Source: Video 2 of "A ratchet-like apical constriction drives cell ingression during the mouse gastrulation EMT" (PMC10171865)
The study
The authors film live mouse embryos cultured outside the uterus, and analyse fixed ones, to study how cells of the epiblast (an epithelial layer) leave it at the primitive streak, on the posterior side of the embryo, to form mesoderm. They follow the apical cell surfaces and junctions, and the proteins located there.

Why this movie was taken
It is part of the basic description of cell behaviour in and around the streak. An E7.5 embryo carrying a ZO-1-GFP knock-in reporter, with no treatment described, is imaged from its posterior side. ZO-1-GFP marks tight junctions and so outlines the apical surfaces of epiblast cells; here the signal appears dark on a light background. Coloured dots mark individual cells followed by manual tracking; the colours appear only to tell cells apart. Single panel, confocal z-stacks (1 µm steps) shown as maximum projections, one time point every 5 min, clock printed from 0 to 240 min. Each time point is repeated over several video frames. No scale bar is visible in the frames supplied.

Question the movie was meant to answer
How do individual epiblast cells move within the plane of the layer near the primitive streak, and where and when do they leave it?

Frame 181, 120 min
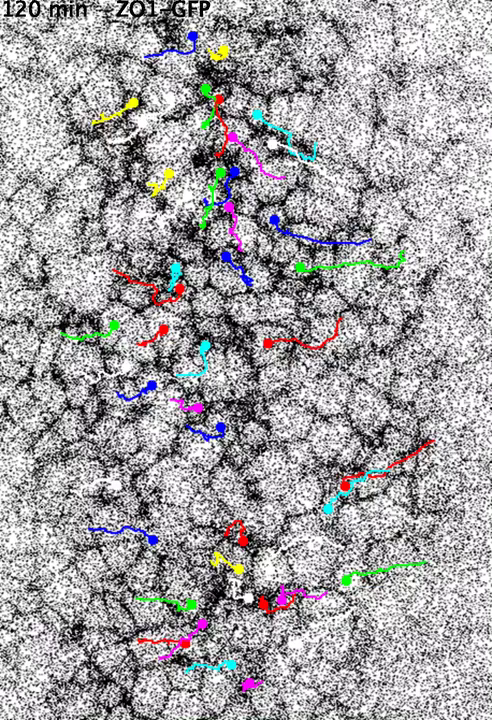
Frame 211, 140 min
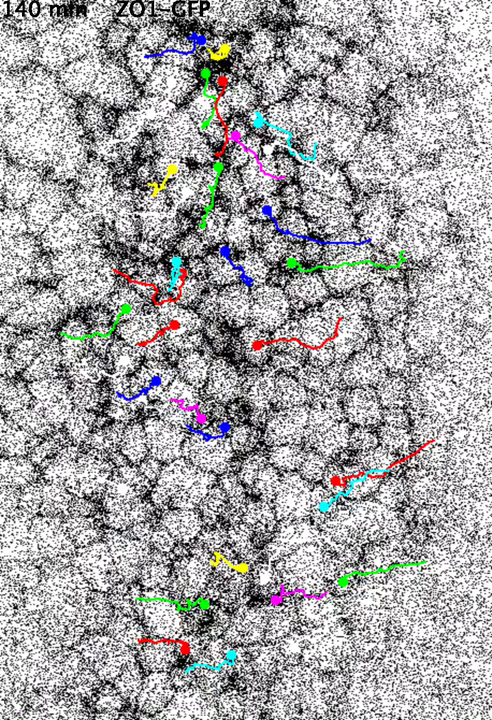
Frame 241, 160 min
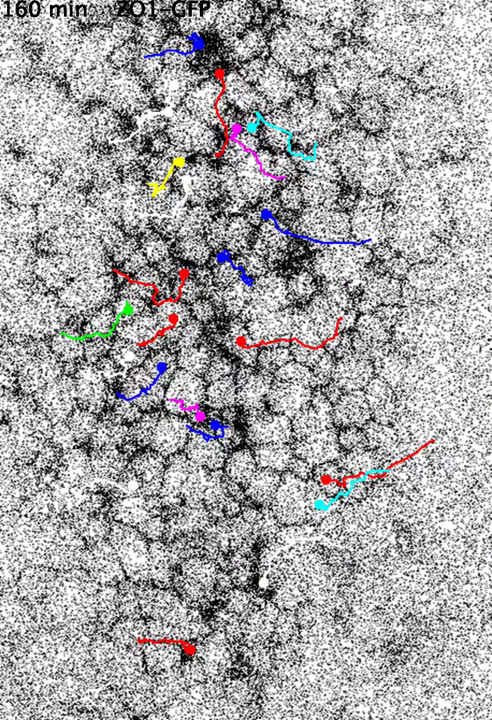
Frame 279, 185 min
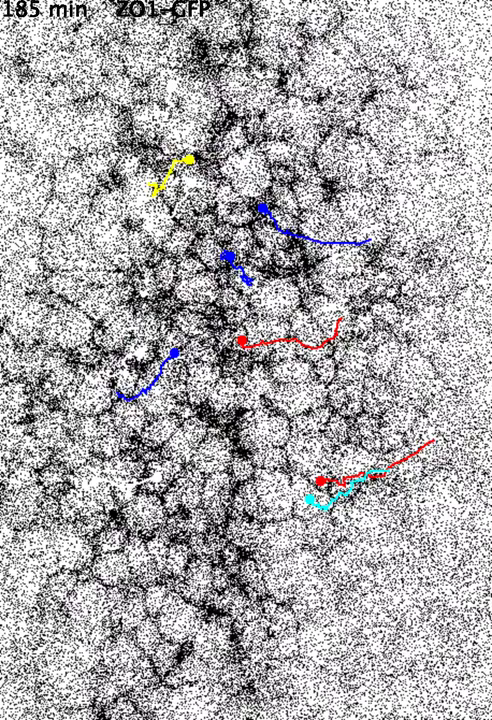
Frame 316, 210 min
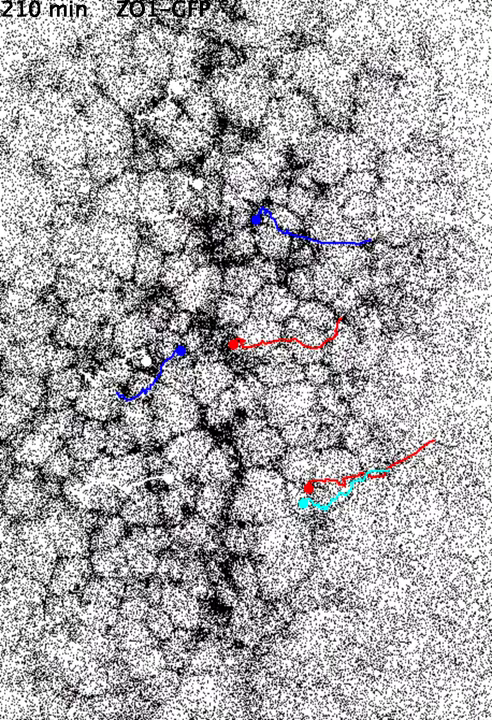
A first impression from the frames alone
Cells that start apart draw together to well under a cell width before their tracks end. Seen in frames: at least four pairs close up before loss. The flank arrival and resident at the mid-field border nearly overlap at 155 min, and both are gone by 170 min. Two upper arrivals are less than half a cell width apart at 150-175 min and end within about 5-10 min of each other. Two mid-streak residents halve their spacing by 160 min, then one is lost. The lower flank pair roughly halves its spacing between 120 and 215 min. Inference: dots this close imply two small apices beside each other, so constriction may run in parallel in adjacent cells even if final exit is staggered. The summary's test for coordination used cells that started as neighbours, so it would miss cells that became neighbours. A simpler explanation is that all leaving cells are small and crowd together.

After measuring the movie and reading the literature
Leaving cells bunch up; coordinated exit not shown
In one mouse embryo, four noticed pairs of cells end up close together before leaving the outer layer (three of them began clearly apart), as the paper already describes for other cells, and across 108 tracked cells close-by exits are not detectably more simultaneous than chance.

Epiblast cells flow to the midline of the mouse embryo, shrink their apical surface and leave the layer at the primitive streak. The first reader saw cells draw close before their tracks end and suggested that they constrict in parallel. That mechanism is untested here: apical outlines under the dots cannot be read. Only positions and exit times could be measured, in one embryo.

The closeness is real. All four named pairs close up, from 64, 46, 31 and 54 px to 8.9, 13.2, 17.5 and 12.6 px, and partners end 5-15 min apart. Three of four began clearly apart; the other began at ordinary spacing (median nearest dot 29.4 px). ZO-1 tightens around dots as tracks end, so two shrinking cells in a narrow streak must finish near each other.

Are exits linked? Among 108 cells, 18 of 100 pairs with exit positions under 28 px leave within 10 min, against 13.6 expected (p=0.12), and 36 against 28.7 within 25 min (p=0.07). Shuffling within regions weakens this (p=0.41 and 0.34 under 30 px). Pairs that became neighbours give 9 of 51 against 6.9 (p=0.26). Strong coupling would have been detected; weak coupling would not.

Evidence against my reading comes from late exits. After 120 min, 8 of 15 close pairs leave within 10 min against 3.5 expected (p=0.011), and 13 of 15 within 25 min (p=0.001). Removing the named pairs leaves 6 of 11 (p=0.042); removing the upper four-cell cluster leaves 3 of 10 (p=0.40), yet 8 of 10 within 25 min (p=0.016); removing both leaves 1 of 6. The late signal therefore rests on cells already picked out, and the remainder is too small to judge.

Video 7 is mixed. Of four clustered leaving cells, from 85 to 110 min one falls from 3356 to 73 px and a neighbour from 768 to 138, while a third changes little (695 to 553) and a fourth first expands (333 at 90 min, 590 at 100) and then shrinks to 214. Some neighbours shrink together, others do not.

The paper already reports the event. It says some cells gain neighbours before coordinate ingression, and Figure 1-figure supplement 1D,E circles such a group from these tracks, which matches my upper cluster. Its clustering rule uses adjacent neighbours at ingression, so the reader's criticism fails. Neighbour influence on ingression is known in chick. What remains is a chance comparison in one embryo: not significant overall, with an unresolved late excess.

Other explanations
1. Local coupling of constriction or exit between cells that have become neighbours, perhaps late or in occasional clusters; about 18%. For: late excess; 6 of 59 cell-time points with a newly acquired neighbour lost within 10 min ended (10.2%, against 5.3% unexposed), late 4 of 13 against 9.7%; all closest-pair comparisons lean the same way; 2 of 4 touching cells co-shrink in Video 7. Against: whole-movie tests not significant; adjusted hazard ratio (odds) 1.25 (0.58-2.31), late 1.47 (0.20-5.70), both uninformative; late excess disappears without the cells already picked out. 
2. Tracks ending together from local signal loss or annotator choice: lower and right field degrades. Not tested; about 8%. 
3. Different heights overlapping in projection, or click jitter at 9-15 px: only projections exist, so not testable; spacing falls over tens of minutes, which jitter would not give. About 4%.

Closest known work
PMC10171865 (source; passages, Figures 1, 2 and their relevant supplements opened): same embryo and tracks, same claim that some cells gain neighbours then leave together. Left as new here: only a shuffled comparison of exit times, mostly non-significant. 
PMC4029171 (passages opened): nearest other paper. In chick, ingressed cells raise the probability of EMT in neighbouring epiblast through a Nodal-dependent community effect, and depressions 3-4 cells wide suggest coordinated apical constriction. Differs in species and in using grafts and models rather than tracked apical pairs. 
PMC7616279 (abstract opening only): crowding triggers delamination of mouse cells. 
PMC3704669 (abstract opening only): light-sheet tracking of mouse epiblast; paired exit not mentioned there.

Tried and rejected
- Pairs under 20 px apart at last common time differ by under 30 min in 50% (n=36) against 31-34% at 20-120 px. Not taken as coupling: cells that close are both small and near their end. 
- Matched risk sets: under 18 px, 31% lost within 10 min against 17% (n=26); under 35 px, 17% against 16% (n=144). Late: under 28 px, 60% against 16% (n=15), same few cells. 
- By time window: exits 0-60 min 6 of 8 close pairs within 10 min against 59% (p=0.29); 60-120 min 4 of 13 against 36% (p=0.76); at or after 105, 120, 135, 150 min p=0.007-0.014, overlapping windows. 
- Hazard regression: intervals too wide. 
- Video 7 automatic areas failed twice, worked with colour thresholds from 75 min. 
- Area correlation between Video 2 pairs not run: overlapping windows, no outlines.

